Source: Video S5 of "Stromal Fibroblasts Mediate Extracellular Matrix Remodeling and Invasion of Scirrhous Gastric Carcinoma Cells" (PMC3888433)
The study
The authors culture human scirrhous gastric carcinoma cells together with fibroblasts from patients' gastric tumour tissue on a three-dimensional Matrigel layer. They examine how the two cell types behave with each other and with the matrix, and test chemical inhibitors.

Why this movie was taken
It is the solvent (DMSO) control for matching movies of cocultures treated with H1152 (a Rock inhibitor) or dasatinib (a Src/Abl inhibitor). 44As3 carcinoma cells carry CellTracker Green (green); CaF37 fibroblasts carry CellTracker Orange (shown red). These are whole-cell dyes that only mark cell type; overlap looks yellow or orange. The colours lie over a grey transmitted-light image. Single panel, time-lapse fluorescence microscopy, one frame every 5 min for 14 h 45 min (178 frames). The delay between plating and the first frame is not stated. No clock or scale bar is visible.

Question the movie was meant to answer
Without inhibitor, how do the two cell types move, contact one another and arrange themselves on the Matrigel over time?

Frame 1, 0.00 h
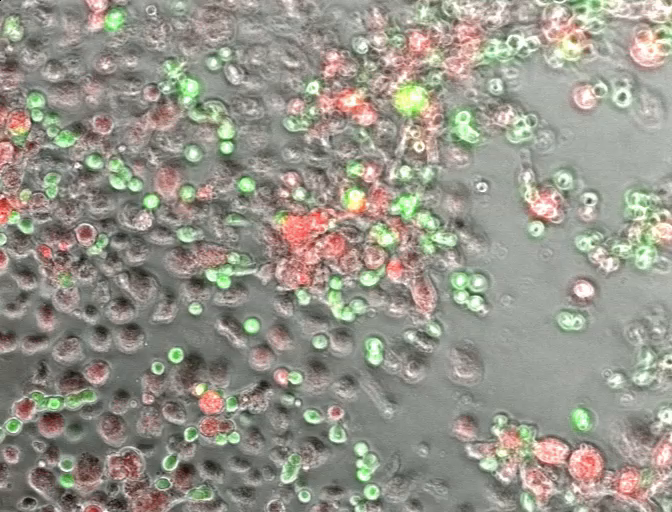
Two cell types from scirrhous gastric cancer share a soft, laminin- and collagen IV-rich Matrigel bed: 44As3 carcinoma cells (CellTracker Green) and CaF37 tumour-derived fibroblasts (CellTracker Orange). In other systems, fibroblasts pull on matrix through integrin adhesions and Rho/Rock-driven actomyosin, while Src-family signalling turns adhesions over; the resulting tension and remodelled matrix can draw cells together and give carcinoma cells paths to follow. With solvent alone, these pathways should be intact, so this movie sets the baseline for what Rock or Src/Abl inhibition removes.

At the start, the coculture is only loosely organised. The carcinoma cells are small and round, sitting singly or in short chains and clumps, which suggests cell-cell adhesion but little spreading. The fibroblasts are larger and mostly rounded or ovoid, with only a few elongated, so most are not visibly stretched along the matrix. Many large cells carry little dye and are probably weakly labelled fibroblasts, though the dye alone cannot settle this. Mixed aggregates already exist, with carcinoma cells against fibroblasts in the central mass and smaller islands, so some contact preceded filming. Density is uneven, and bare gel separates the crowded region from sparser islands. Whether contraction, migration or simple settling built these aggregates cannot be told yet.

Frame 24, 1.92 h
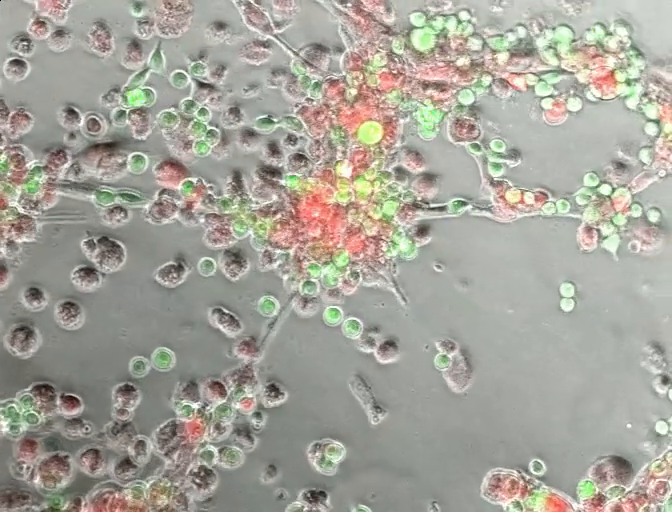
The coculture is gathering into mixed clusters and starting to link them. The central mass becomes more compact, with its upper and lower bright groups closing by about a third. The left side thins out as cells join neighbouring groups or slide out of the field with the left cluster, and more bare gel appears between the groups. In the last 40 min or so, long straight processes become conspicuous. One extends from the central mass as a stub, then joins the island to its right; others run toward the left cluster and the group below.

These processes are probably stretched fibroblasts, several too weakly dyed to identify. Their straightness suggests tension, consistent with Rock-driven actomyosin pulling on cells and matrix, though force is not measured here. Most carcinoma cells stay round and collect around fibroblast-rich cores or bead along the strands, while a few become spindle- or teardrop-shaped. This suggests that they are carried or guided more than they spread, but active crawling remains possible. A lone elongated body on open gel, undyed and constant in outline so probably dead or inert, shifts by less than one carcinoma-cell diameter. That argues against wholesale gel drift, though not against local deformation. The earliest sharpening of outlines is partly focus.

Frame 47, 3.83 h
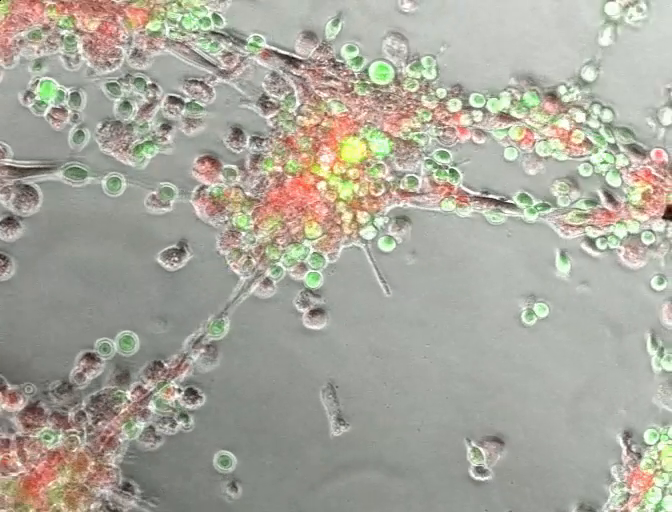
The fibroblast-rich clusters are drawing together into a network of taut cords, with clearer gel between them. The strand from the central mass to the lower-left group thickens as neighbouring cells align along it. A dark rounded cell and a carcinoma cell join it by about 3.5 h, while the group at its base packs tighter. Another cord now ties the central mass to a large aggregate entering at upper left.

Toward the left edge, isolated round cells shift together up and outward without elongating, about twice as far as the lone elongated body. That suggests local gel stretching, probably by fibroblast traction from aggregates at or beyond the edge. The left strand thins, and two carcinoma beads on it nearly double their separation by about 3.3 h, as if it is being stretched, before another carcinoma cell joins the strand beside one of them.

Most carcinoma cells remain round on cords and cluster rims. Two on open gel separate, one moving toward the right cord and then back, and they regroup by about 3.5 h, so some probably crawl. The free process below the central mass persists but finds no partner.

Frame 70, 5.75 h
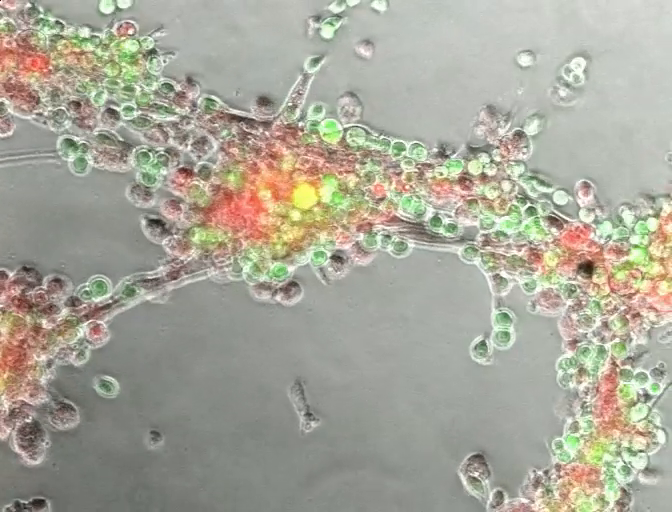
The fibroblast-rich network is contracting and fusing into fewer, thicker cords. The two parallel cords between the central mass and the right-hand aggregate zip together, crowding round carcinoma cells into the gap. The lower-left aggregate closes on the central mass, while cells along the right side join into a new branch, with fibroblasts in its core and carcinoma cells on its flanks. A mixed string above the cord, with a bright fibroblast among carcinoma cells, folds down onto it by about 5.5 h. The lone elongated body shifts much less than the aggregates, so they are moving relative to their surroundings, probably pulled by fibroblast actomyosin.

A thin process, probably from a fibroblast, links the right cord to a teardrop-shaped carcinoma cell from about 4.1 h and lengthens as the two part. At about 4.8 h one member of the nearby free carcinoma pair leaves its partner and within about 10 min reaches the tethered cell. The tethered pair therefore forms by joining, not division. Near the lower-left aggregate another free carcinoma cell repeatedly elongates and rounds, and travels about half again as far as a dark round cell beside it. Some carcinoma cells thus move actively. The partnerless process below the central mass shortens and is nearly gone by 5.75 h, suggesting that unsuccessful extensions retract.

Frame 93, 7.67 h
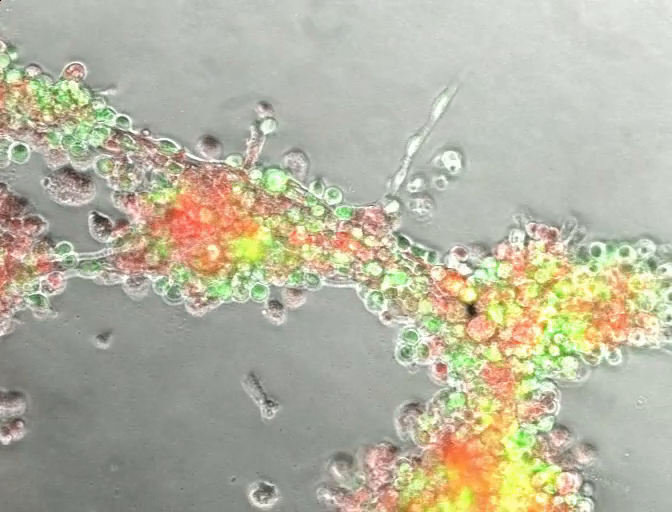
The network is collapsing into a thick, branched junction, probably because fibroblast actomyosin is still shortening the cords. The right and lower-right aggregates close on the central mass much farther than the lone elongated body shifts, and the lower-left link shortens to a stub. A fibroblast in the vertical branch changes from spindle to squat as its neighbours converge, through contraction or lost tension. Overlapping dyes and blurred glow increase in the right aggregates, suggesting cells piling up in depth rather than fusing.

The tethered carcinoma pair gains the partner left behind earlier by about 6.1 h, and the trio reaches the cord by 7.3 h as the process shortens. This looks like retrieval, though the cells may also crawl. The free carcinoma cell that was changing shape reaches the lower-left aggregate by about 6.7 h.

Above the cord, pale, probably carcinoma cells elongate along one line and join end to end by about 7.1 h, making a thin chain anchored at the cord. The outermost was already lying on the gel and is left farther behind as the cord draws away, so the chain may be stretched between the two as much as it is spreading. A small round cell below the cords moves with the lower-left aggregate without elongating, supporting regional gel deformation.

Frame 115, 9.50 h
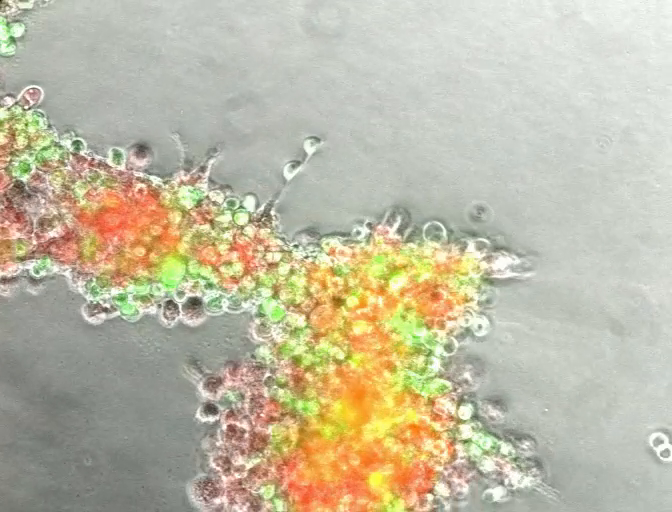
The network is condensing into a compact mixed mass, probably because fibroblast contraction is now unbalanced by outside anchorage. The right-hand aggregate retreats from the field edge with one tapered process behind it, visible by 8.6 h and shorter by 9.5 h. This looks like a trailing fibroblast tail, possibly after losing an attachment, though no break is seen. The vertical branch rises and broadens into the junction, where overlapping dyes and burial of a dark speck indicate cells stacking in depth. The gap beside the central mass closes around its round cells.

The contracting lower lobe sweeps up a round cell by about 8.6 h, then reaches the lone elongated body by about 9.0 h, and a rounded fibroblast begins to cover it. That body has drifted left by about nine carcinoma-cell diameters since the start without changing shape, so drift of the gel or stage contributes to the shared motion.

The thin chain shortens, and by 9.2 h its cells have rounded up, leaving two beads on a thread by 9.5 h. The elongation was therefore reversible, and its outer cell had been left behind by the cord rather than escaping from it.

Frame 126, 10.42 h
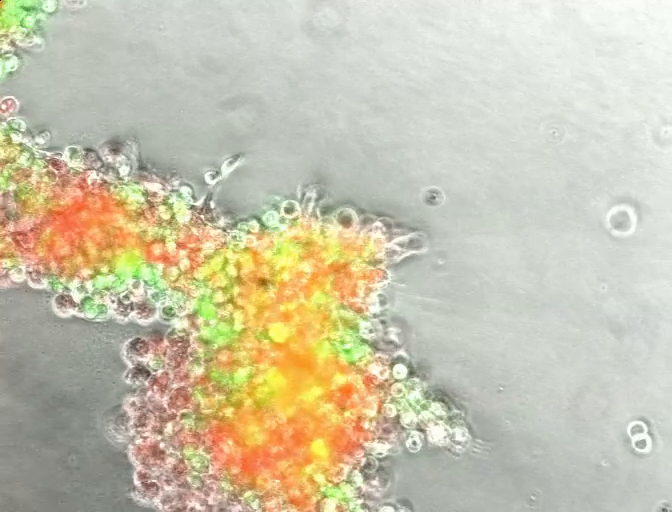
The mixed mass is still contracting, and fibroblast actomyosin remains the likely motor. The right arm shortens as its trailing end pulls in about twice as far as the fibroblast-rich core of the left cord moves. The fibroblast-rich flank also rises toward the cord, narrowing the notch between them. Stage drift alone cannot explain this, because the upper-left aggregate descends into view while the main mass travels left. Small particles and round cells near the mass travel left at least twice as far as a distant cell doublet, without the round cells elongating. That gradient fits gel being dragged inward, although loosely attached cells could be carried by fluid.

The lower-left flank closes over the lone elongated body, whose projecting end disappears under rounded fibroblasts by about 9.8 h, so the contracting mass overruns what lies on the gel. Free processes keep withdrawing: the right-hand tail becomes shorter and blunter. The two-celled thread shortens toward the cord; its outer cell re-elongates, so it still changes shape but gains no ground.

Carcinoma cells remain in patches within the mass and along its rims, with no visible outward invasion.

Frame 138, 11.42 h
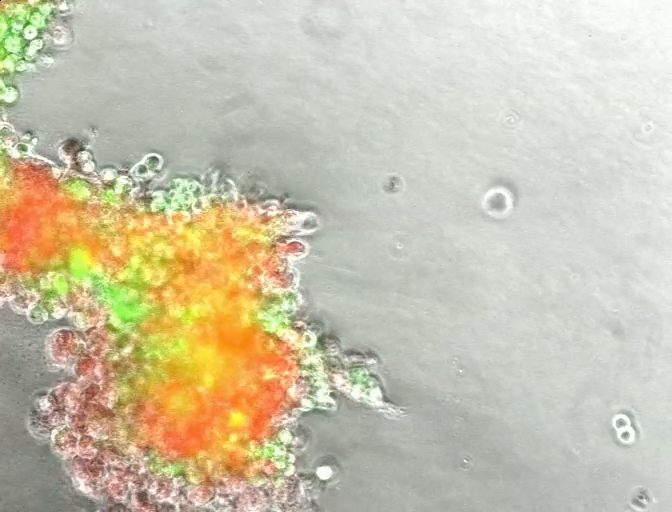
The mixed mass is rounding into a thicker body, probably because fibroblast actomyosin and cell-cell adhesion are pulling its arms in. Its upper right corner moves left about twice as far as the fibroblast core of the left cord, so real shortening adds to the shared drift. Individual outlines and the buried dark speck fade in the centre, consistent with cells stacking in depth, though focus may contribute. The upper-left aggregate keeps descending, nearly closing its gap with the cord.

Protrusions still retract. The right spur narrows from a carcinoma-filled wedge to a spike, the corner processes become blunt, and the two-celled thread shortens to a rounded pair at the cord. Carcinoma cells bunch on the upper rim, while rounded fibroblasts dominate the lower-left flank, so mixing is incomplete.

A small round cell near the mass moves inward together with the fine particles around it, more than twice as far as the distant doublet, so it probably rides on gel that is being pulled in. One large round cell farther out travels nearly three times farther still. Inward gel strain should weaken with distance, so that cell is probably loosely attached or carried by fluid.

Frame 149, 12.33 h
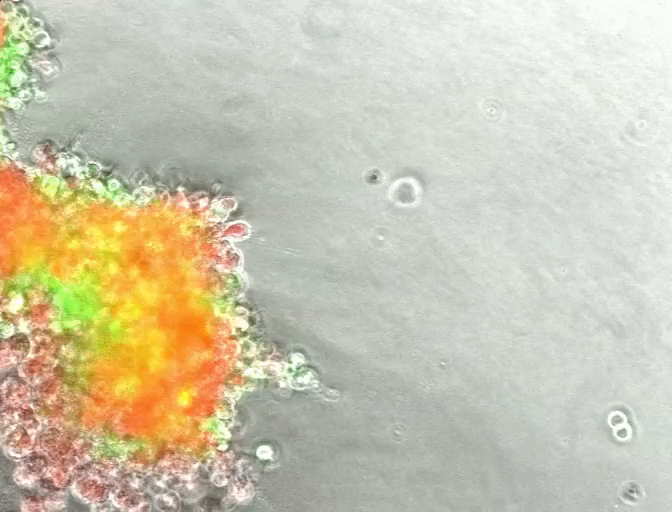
The mixed mass is still contracting, now along two axes, probably through fibroblast actomyosin with cell-cell adhesion holding its parts together. Its upper right corner moves left slightly farther than the carcinoma patch near the cord, while the lower fibroblast lobe rises by about one carcinoma-cell diameter and the upper rim beside the cord stays nearly level. Rounded fibroblasts on the lower-left flank pack upward until the notch below the cord is nearly closed.

The distant cell doublet barely moves, so stage drift now explains little of the mass's travel. Small particles and cells nearer the mass move inward at least three times as far as distant ones, which supports gel being pulled in. The large round cell again outruns them all, as a loosely attached cell would.

The carcinoma-bearing right spur narrows and follows the mass inward. The rounded pair merges into the upper rim, and the upper-left aggregate closes on the cord, with carcinoma beads nearly bridging the gap. No carcinoma cells visibly invade outward.

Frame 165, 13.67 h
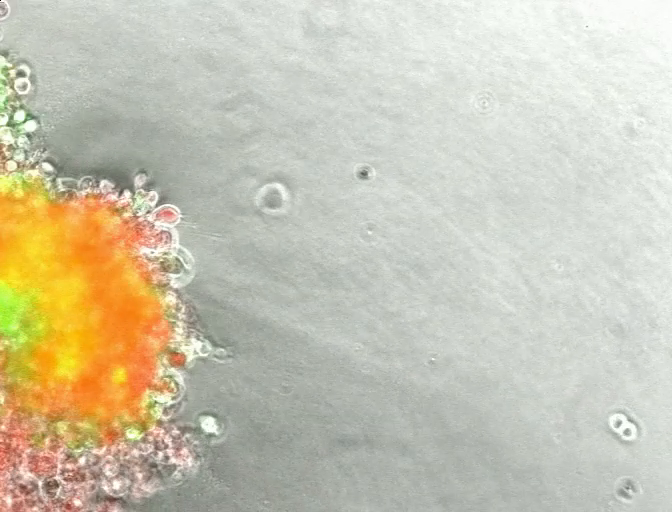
The mixed mass now travels more than it shortens. Its upper right corner, embedded carcinoma patch and lower lobe move left at a steady pace by nearly equal amounts, while the distant doublet stays put. Contraction within the visible part has therefore slowed, and the mass is probably being hauled toward cells beyond the field by fibroblast actomyosin. Small gel-borne particles move only about one-seventh as far, so the mass probably slides over or peels from the gel as well as dragging it. The large round cell overtakes a small neighbour that hardly moves, confirming that it is poorly anchored.

The outer margin becomes a smooth dome as the carcinoma-bearing spur shortens by nearly half and its cells draw into the rim. The upper-left aggregate joins the mass through a continuous bridge of cells. A clear bulge enlarges on the right rim and persists for about an hour, perhaps a large bleb or swollen, damaged cell. Carcinoma cells still do not visibly invade outward.

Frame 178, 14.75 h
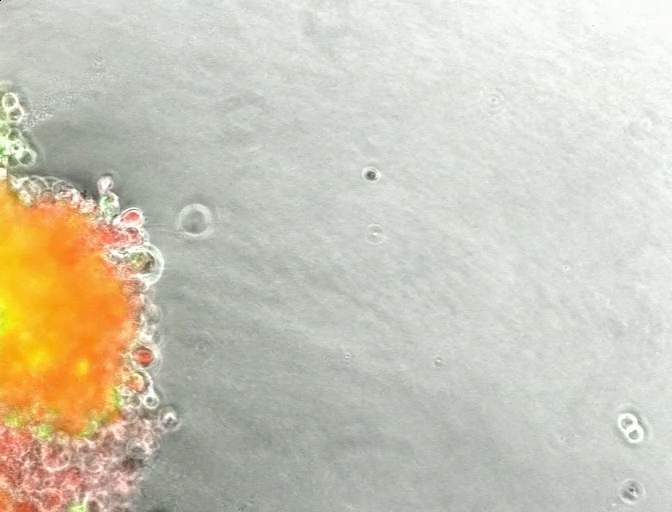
The mixed mass is still being hauled toward cells beyond the field, probably by fibroblast actomyosin, but its visible part now moves almost as one body. Marginal fibroblasts, the deeper bright patch and the lower flank shift left by similar amounts. Small particles and the distant doublet shift slightly the other way, fairly evenly, which suggests stage or whole-gel drift rather than local recoil. The mass therefore slips past most of this gel, consistent with weak anchorage.

The last pointed spur collapses into the rim between about 13.8 and 14.4 h, while the upper-left aggregate still descends onto the mass. Local compaction thus continues within the overall travel. The large round cell moves inward about twice as far as the mass, as if loosely attached. A second small cell appears beside the lower-rim carcinoma cell by 14.2 h; division or exposure of a neighbour could explain it.

Without inhibitor, the loose coculture has become a compact mass with carcinoma cells incorporated and no visible outward spread over the gel. In related cocultures such mixed foci invade the Matrigel beneath them, with fibroblasts at the centre and front (PMC4695876). This view from above cannot show that, so invasion is not excluded.

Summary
Fibroblasts and carcinoma cells turn a soft matrix into a collapsing tissue. Fibroblasts probably supply most of the pull through actomyosin, while adhesion keeps carcinoma cells attached. At 0 h the coculture is a loose scatter of mostly round cells with a few mixed aggregates. By about 1.9 h these aggregates gather and send out straight processes, and by 3.8–5.75 h taut cords with fibroblast-rich cores link them, with round carcinoma cells beaded along the flanks. Some free carcinoma cells also crawl. Between 5.75 and 9.5 h the cords shorten, zip together and fuse into a thick branched junction as cells stack in depth. Free processes mostly withdraw. From 9.5 to 12.3 h the arms and notches close, making a compact body. After about 12.3 h the visible part shortens less and travels more, apparently toward cells beyond the field. Small particles near the mass moved about half as far as its rim or more at 9.5–10.4 h, but only about one-seventh as far at 12.3–13.7 h, suggesting that its hold on the gel weakens.

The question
The movie answers the descriptive question clearly for this field, but the mechanism only partly. Without inhibitor, the two cell types go from scattered (0 h) to mixed cords (5.75 h), a branched mass (9.5 h) and a compact aggregate (12.33–14.75 h). Carcinoma cells contact fibroblasts throughout, mostly stay round, and are gathered into the mass or its rim. No sustained spread over the gel is visible, but related foci invade the Matrigel beneath them (PMC4695876), which this view cannot show. Much of the mass leaves the field, so its final form is unknown. Overlapping dyes may reflect stacking, weakly dyed cells are uncertain, and force is not measured.

The matched movies support a need for both pathways. With H1152, cords and long processes form, but the network still spans the field at 14.75 h. With dasatinib, cells gather only into local islands with few links. Cell patches move about three to five times more slowly than here with H1152, and four to seven times more slowly with dasatinib. Each is one field and both inhibitor fields start denser, so this points to Rock in collapse and Src/Abl in linking without proving which cell needs them.

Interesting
First, a thin process probably retrieves carcinoma cells. It holds one carcinoma cell from about 4.1 h, a second crawls to it by 4.9 h and a third joins by 6.1 h; the process then shortens as the trio reaches the cord by 7.3 h. Fibroblasts may reel in tumour cells that also seek contact, and long protrusions joining the two cell types are reported in related cocultures (PMC4695876). Confidence is high for the joining and moderate for retrieval; membrane-labelled fibroblasts and laser cutting of the process would test it.

Second, elongation of probable carcinoma cells is reversible. A chain forms by about 7.1 h between the withdrawing cord and a cell left behind on the gel, rounds up by 9.2 h and later joins the rim. Stretching and then slackening of the line could explain this, as could loss of matrix tension. Confidence is high for the shape change and low for the cause; holding the gel under tension, with integrin or E-cadherin blocking, would help separate the causes.

Third, sorting is incomplete: rounded, probably fibroblast, cells persist along the lower flank from 9.5 to 14.75 h, outside the bright core. They may be less contractile, less adhesive or late arrivals. Confidence is moderate for the arrangement and low for the cause; nuclear-label tracking, confocal sections and phospho-myosin staining would test it.

